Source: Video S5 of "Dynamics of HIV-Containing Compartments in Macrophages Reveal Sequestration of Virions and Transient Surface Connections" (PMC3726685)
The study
The authors infect primary human macrophages, derived from blood monocytes, with HIV-1 carrying GFP inside the Gag structural protein, and use live imaging and electron microscopy to study the internal virus-containing compartments (VCCs) over time after infection.

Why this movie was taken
It is part of the live 3D imaging of VCCs. The macrophages were infected for 4 days with HIV Gag-iGFP ΔEnv, a single-cycle virus that makes no Env or Vpr. The only signal is GFP fluorescence (shown in white/grey), which reports Gag; the bright bodies are Gag-positive compartments. Single panel: a 3D reconstruction from spinning disk confocal stacks, shown in a dashed bounding box with coloured axis marks. The box is a small volume, and the cell outline is not visible. One stack every 5 min, 37°C, 5% CO2. No clock or scale bar is visible in the frames provided; the file has 50 frames but only about 11 look distinct, so total duration is unsure.

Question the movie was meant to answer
How do Gag-positive compartments inside an infected macrophage behave over time?

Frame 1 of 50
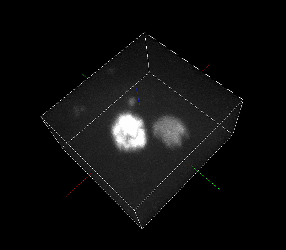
A macrophage infected for four days is storing its own virus output in internal virus-containing compartments (VCCs). The provirus drives synthesis of Gag in the cytosol; from other work, Gag's myristoylated matrix domain carries it to PI(4,5)P2-rich membrane, where it multimerises and buds. In macrophages much of this budding goes into VCCs, tetraspanin-rich compartments that can be continuous with the plasma membrane, so virions collect in a lumen inside the cell. Because this virus makes no Env, it cannot spread by new rounds of infection, and Gag-iGFP should mostly report what each cell makes itself. The movie asks whether these stores stay separate or move, fuse, split, fill or empty.

At the start, Gag is concentrated very unequally. One large compartment is packed with it, bright enough to saturate the display except for an uneven, dimmer patch that may be a Gag-poor pocket or fold. A similarly sized neighbour has a much weaker, more even signal and an indented edge, so it probably holds fewer particles per volume. A small, weak body lies close to the bright compartment, with fainter ones farther off. The gaps suggest separate stores, but thin connections could go undetected, and without a cell outline I cannot tell whether all belong to one macrophage.

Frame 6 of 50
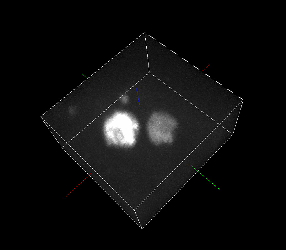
The Gag stores move together but do not mix. Both large compartments, the small body and the remaining faint one shift by a similar distance in the same direction, so the whole cell region probably moved, or the stage drifted, rather than motors hauling each compartment separately. The gap between the large compartments stays open and the strong one remains far brighter than its neighbour, so I see no fusion or bulk transfer of Gag.

Both large compartments do change shape. The weaker one goes from a lopsided outline to a more compact one with a notched side, and the Gag-poor patch in the bright one becomes a clearer oval. Their limiting membranes are therefore probably pliable, perhaps pushed by cytoskeleton or nearby organelles, although rotation could also show a different face. The patch persisting favours a real pocket or fold over noise. The faintest distant body is no longer detectable, but it was too near background to call this emptying.

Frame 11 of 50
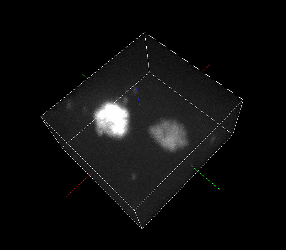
The two large Gag stores now move independently. The strong one shifts away from its neighbour while the weaker one goes the opposite way, so the gap between them more than doubles. Drift of the stage or whole cell cannot do this, so the shared shift seen earlier does not mean they are rigidly linked. Cytoskeletal forces probably reposition them within one macrophage, though two cells moving apart would look the same.

The weaker compartment is stretched obliquely, with a blunt point toward its neighbour. That could be a membrane under tension or a tether, but I see no Gag bridge and neither brightness shifts as bulk transfer would require. In the strong compartment, the Gag-poor pocket now opens as a notch at the edge, which suggests a fold or indentation, or a turned view of one.

The small body is dimmer and nearly touches the strong compartment, which has moved toward it; fusion is not shown. Several faint Gag spots appear elsewhere, perhaps small mobile compartments or particles entering the detectable volume.

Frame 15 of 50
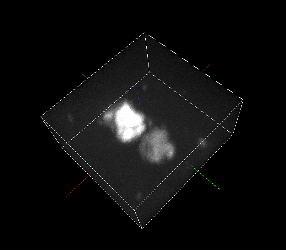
The two large Gag stores reverse course and come back together, closing the gap that had just opened. They now touch as far as this imaging can tell: the seam between them is dim but still about twice the background, so any remaining gap is too narrow to resolve. They have not mixed, because the strong store stays far brighter right up to the seam and the weak one keeps its earlier average brightness. Such back-and-forth movement fits compartments jostled by cytoskeleton within one macrophage, although two touching cells remain possible.

A faint Gag body also sits on the strong store's flank beside the contact, reaching toward the weak one. It could be a thin connection or a separate small compartment caught there; a dimmer strip still sets it off from the strong store.

Both stores remodel. The strong one draws out to a point on its far side, and its open notch is replaced by narrow Gag-poor seams, as if folds had closed or separate packed lobes lie together. The weaker one becomes lobed, with a brighter knob set off by a notch, so its Gag is less even.

Another small Gag body now flanks the strong store opposite its neighbour, joined by weak haze. It may have split off, arrived to dock, emerged from behind, or be the small body seen earlier, relocated; one step cannot tell.

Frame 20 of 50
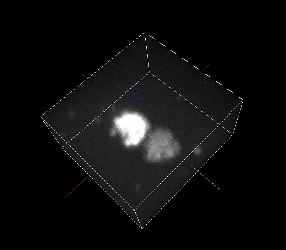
The two Gag stores press closer still without mixing, so contact alone is not enough to make these compartments share their contents. The strong one moves toward the weaker one, their centres draw about a tenth nearer, and the seam between them becomes less distinct. The strong one still remains far brighter right up to the border, and the weaker one's average brightness is unchanged. They may be held as neighbours by crowding or cytoskeleton, with separate limiting membranes that are not yet primed to fuse.

Each store keeps remodelling. The strong one loses its point and rounds up on that side, while a Gag-poor notch reopens on its flank away from the neighbour. This again favours a pliable fold, although rotation could expose it. The weaker one takes in its brighter knob and becomes a broad wedge with more even Gag, so the knob was probably a lobe of the same compartment.

The small body flanking the strong store is now dimmer and smaller, and lies further along its side. It could be merging, losing Gag or partly hidden; the saturated neighbour would mask any small gain. The faint body beside the contact can no longer be told apart from the two stores.

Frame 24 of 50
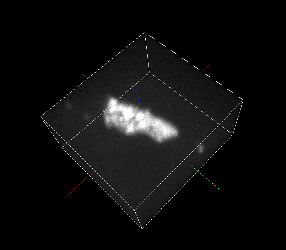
The two Gag stores have now joined into one elongated body, most likely by fusion. Within a single 5-min interval the seam disappears and the two ends reach nearly the same average brightness: Gag signal roughly doubles on the weaker side, while the strong side loses most of its saturated core. The displayed signal of the whole body stays within about 12% of the pair's, so Gag has been redistributed rather than newly made. Two unchanged stores simply overlapping could not dim one and brighten the other, although the strong store spreading across the weaker one in this projected view is hard to exclude.

How Gag spread so fast is unclear. In a companion photobleaching recording from this study, a bleached part of a VCC did not refill over about 5 min, so virions in a packed store hardly diffuse. Bulk flow or interfolding of whole virion masses is therefore a more likely route than particles mixing one by one, unless this store was looser inside.

The body stays mottled, with Gag-dense clumps and Gag-poor patches, as expected if masses have been folded together but not fully blended. Its elongated outline shows it has not rounded up.

Fusion makes two separate cells unlikely, especially without Env to drive cell–cell fusion. The earlier close contact may have been docking. The small flanking body is no longer distinct and may have joined too.

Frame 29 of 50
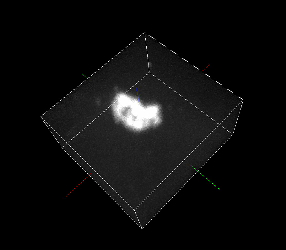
The fused Gag store now pulls together into a shorter, more compact body, and the two original compartments do not separate again. Both sides have nearly the same average brightness, which supports a shared store, although saturation could hide a fine boundary. The body is about 30% shorter than one step earlier and has become bent and kidney-like, with a cleft on one flank. Membrane tension probably favours compaction after fusion, perhaps helped by cytoskeletal squeezing, though turning end-on would also shorten it.

Much of the store is saturated again, but this does not require more Gag. Its visible area falls by about a fifth while its total displayed signal does not rise, so the same virions are probably packed more tightly or stacked deeper along the view. The earlier dimming of the strong side may therefore have come partly from stretching as well as mixing. The total also still matches the two stores combined before they joined, which argues that the weaker store's Gag has been added rather than lost.

An oval Gag-poor pocket and a smaller one persist inside, so internal folds or virion-poor spaces probably survive the merger. The separate spot beyond the far end is no longer visible; its fate is unclear.

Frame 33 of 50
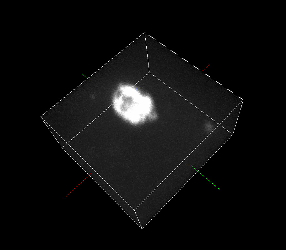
The fused Gag store keeps rounding up, moving further from two joined lobes toward a single compartment. The deep cleft between the former partners has shrunk to a shallow dent and the long axis has shortened again, by a little under a tenth, while most of the store stays saturated. Continued but slower compaction fits membrane tension gradually reshaping a joined compartment, although rotation could still contribute.

Virions do not fill it evenly. The two Gag-poor pockets are replaced by one larger, irregular pocket ringed by dense Gag, so they have probably joined or been brought into line. It could be virion-poor lumen, a deep fold, or an organelle indenting the store; GFP alone cannot tell.

A dim knob now projects from the side that came from the weaker partner. Its Gag signal is close to the weaker store's level before fusion, so it may be a lobe of that store that never mixed; a small compartment docking or budding would look the same. A Gag spot is also visible again beyond that end, in roughly the region where one was lost a step earlier. It may be the same mobile compartment returning to view, with no visible link to the store.

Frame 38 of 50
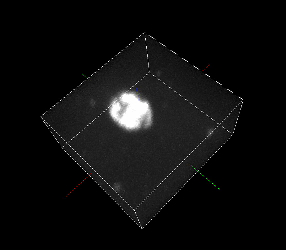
The fused Gag store is now close to a single rounded compartment, and it stays joined. Its long axis has shortened slightly more, but a shallow dent remains on the flank between the former partners, so reshaping seems to be slowing, as expected if membrane tension has less shape left to correct.

The dim knob no longer projects. It now lies along the store's side as a Gag-poor flap, covering nearly twice the area and partly set off by a dim cleft. This makes budding away less likely and fits a poorly filled lobe being folded in, a leftover part of the weaker partner, or a small compartment docked there. It has not filled to match the main store, so any opening between them may be narrow or absent, or its virions may be too tightly packed to spread. The internal Gag-poor pocket narrows to a slit, behaving like a deformable fold or lumen.

The store and two faint Gag spots already present shift in broadly the same direction, so cell movement or drift probably explains much of that displacement. The spots' persistence argues against noise. A further Gag spot appears well away from the store; it may be a small compartment that has moved into the imaged volume.

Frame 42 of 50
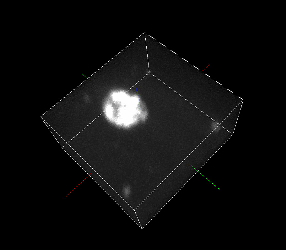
The fused Gag store remains a single compartment, with no sign of separating again, but its rounding has stalled. Its length and outline are essentially unchanged, and the shallow dent between the former partners has not been smoothed out. Membrane tension alone would be expected to erase that dent, so internal folds, dense virion packing or outside pressure probably hold it. Its edge looks a little sharper, but its depth is about the same, so this is not a deepening cleft.

The Gag-poor flap draws in against the store's side: it is thinner and covers less area, though it is no shorter, and Gag signal now bridges much of the dim cleft that set it off. This fits a lobe being folded in or slowly joining, but it remains dimmer than the store, so free mixing is not shown. The internal Gag-poor pocket persists as an irregular slit.

The store and a nearby faint spot shift together, whereas two more distant Gag spots move in other directions. Whole-field drift cannot explain all of this; those spots are probably separate mobile compartments, in this cell or a neighbour.

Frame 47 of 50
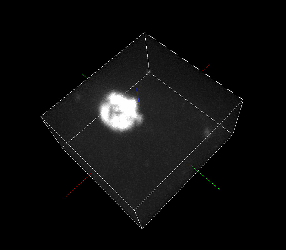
The fused Gag store persists as one compartment, now with its virions arranged as a thick shell around a Gag-poorer centre. The former slit has widened into an irregular pocket, modestly larger and with some Gag signal inside it. The pocket's changing shape shows that the store's interior still deforms, as a lumen or infolding would if it opened and narrowed. This need not mean that virions move freely, because packed masses could shift together, and a slight turn could also widen the view.

The flap has shrunk to a small, dim knob at the store's edge, about half its previous area. Its upper part is gone, leaving a sharp, Gag-dense margin, while a small dim patch lies just inside the knob's base, where the cleft had been closing. Most of the flap has probably been folded in or merged, though some could be hidden behind the store. The knob stays dimmer, so a docked compartment or early budding remains possible.

The shallow dent between the former partners has not deepened, so there is no sign that the two are separating. The store and two distant spots shift in broadly the same direction, suggesting cell movement or drift; a third spot is no longer detectable.

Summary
An infected macrophage makes Gag and stores much of it in virus-containing compartments (VCCs). Times assume that each of the 11 distinct views is one 5-min stack, giving about 50 min in total.

From 0 to 20 min (frames 1–20), two large stores with very different Gag content move and change shape. They separate by about 10 min, then return and lie in contact at 15–20 min without visible mixing. By 25 min (frame 24) they form one elongated body whose two ends are almost equally bright. The weak side has roughly doubled its signal and the strong side has lost most of its saturated core, so they have probably fused. From 30 to 40 min (frames 29–38) the merged store shortens and rounds, mostly in the first step, probably under membrane tension with possible cytoskeletal help. From 40 to 50 min (frames 38–47) its outline hardly changes. It remains single, with dense Gag around a Gag-poorer centre and a small dim knob at its edge. Several faint Gag spots come and go around it.

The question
Gag-positive compartments are mobile and deformable, and they can merge. Two stores kept distinct Gag levels through close contact (frames 15 and 20), then became one body with more even Gag (frame 24), and stayed joined through frame 47. I saw no clear splitting or emptying.

The movie answers the question partly. Merging is well supported because brightness changed on both sides, the seam vanished, and the total displayed signal afterwards matched the two stores combined. However, the moment of fusion falls between stacks, no membrane marker proves a shared lumen, and a thin earlier connection could have widened instead. From other work, most apparent separate vacuoles belong to one larger connected compartment, and Gag-GFP in such compartments stayed without significant rearrangement for over an hour [PMC3751737], so this pair may be unusually active. Saturation hides gradual filling, the cell outline is missing, and this is one example over a short, uncertain duration.

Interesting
1. The stores were in contact for at least one interval before mixing, with a faint Gag body beside the contact at 15 min. Fusion may need docking or a trigger, or a narrow neck may have opened. I am moderately confident in the delay, but not in its cause. Faster imaging with a tetraspanin membrane marker would help.

2. Gag evened out within one 5-min step, yet in this study's photobleaching recording a bleached part of a VCC did not refill over about 5 min. Whole virion masses may therefore have flowed or interfolded, rather than particles diffusing. The dim flap and knob seen later have Gag levels near those of the weak store before fusion and could be a part that never mixed. My confidence is low to moderate, because the bleached store was a different one and may have been more tightly packed. Photobleaching one store before contact, or tagging the two stores differently, would test this.

3. The merged store was long and less saturated at 25 min, then compact and saturated by 30 min. Cytoskeletal pulling may have stretched the stores as they joined, with tension later compacting them; from other work, an intact actin cytoskeleton keeps these compartments organised [PMC3751737]. My confidence is low to moderate, since rotation could contribute. Unsaturated integrated intensity and 3D volume, with and without actin or microtubule drugs, would separate these.

4. A Gag-poor pocket changed shape and ended ringed by dense Gag. It could be virion-poor lumen, a membrane fold or an indenting organelle. I am fairly sure the pocket is real, but unsure of its nature. Correlative electron microscopy, or a membrane-impermeant dye to test surface access, would help.

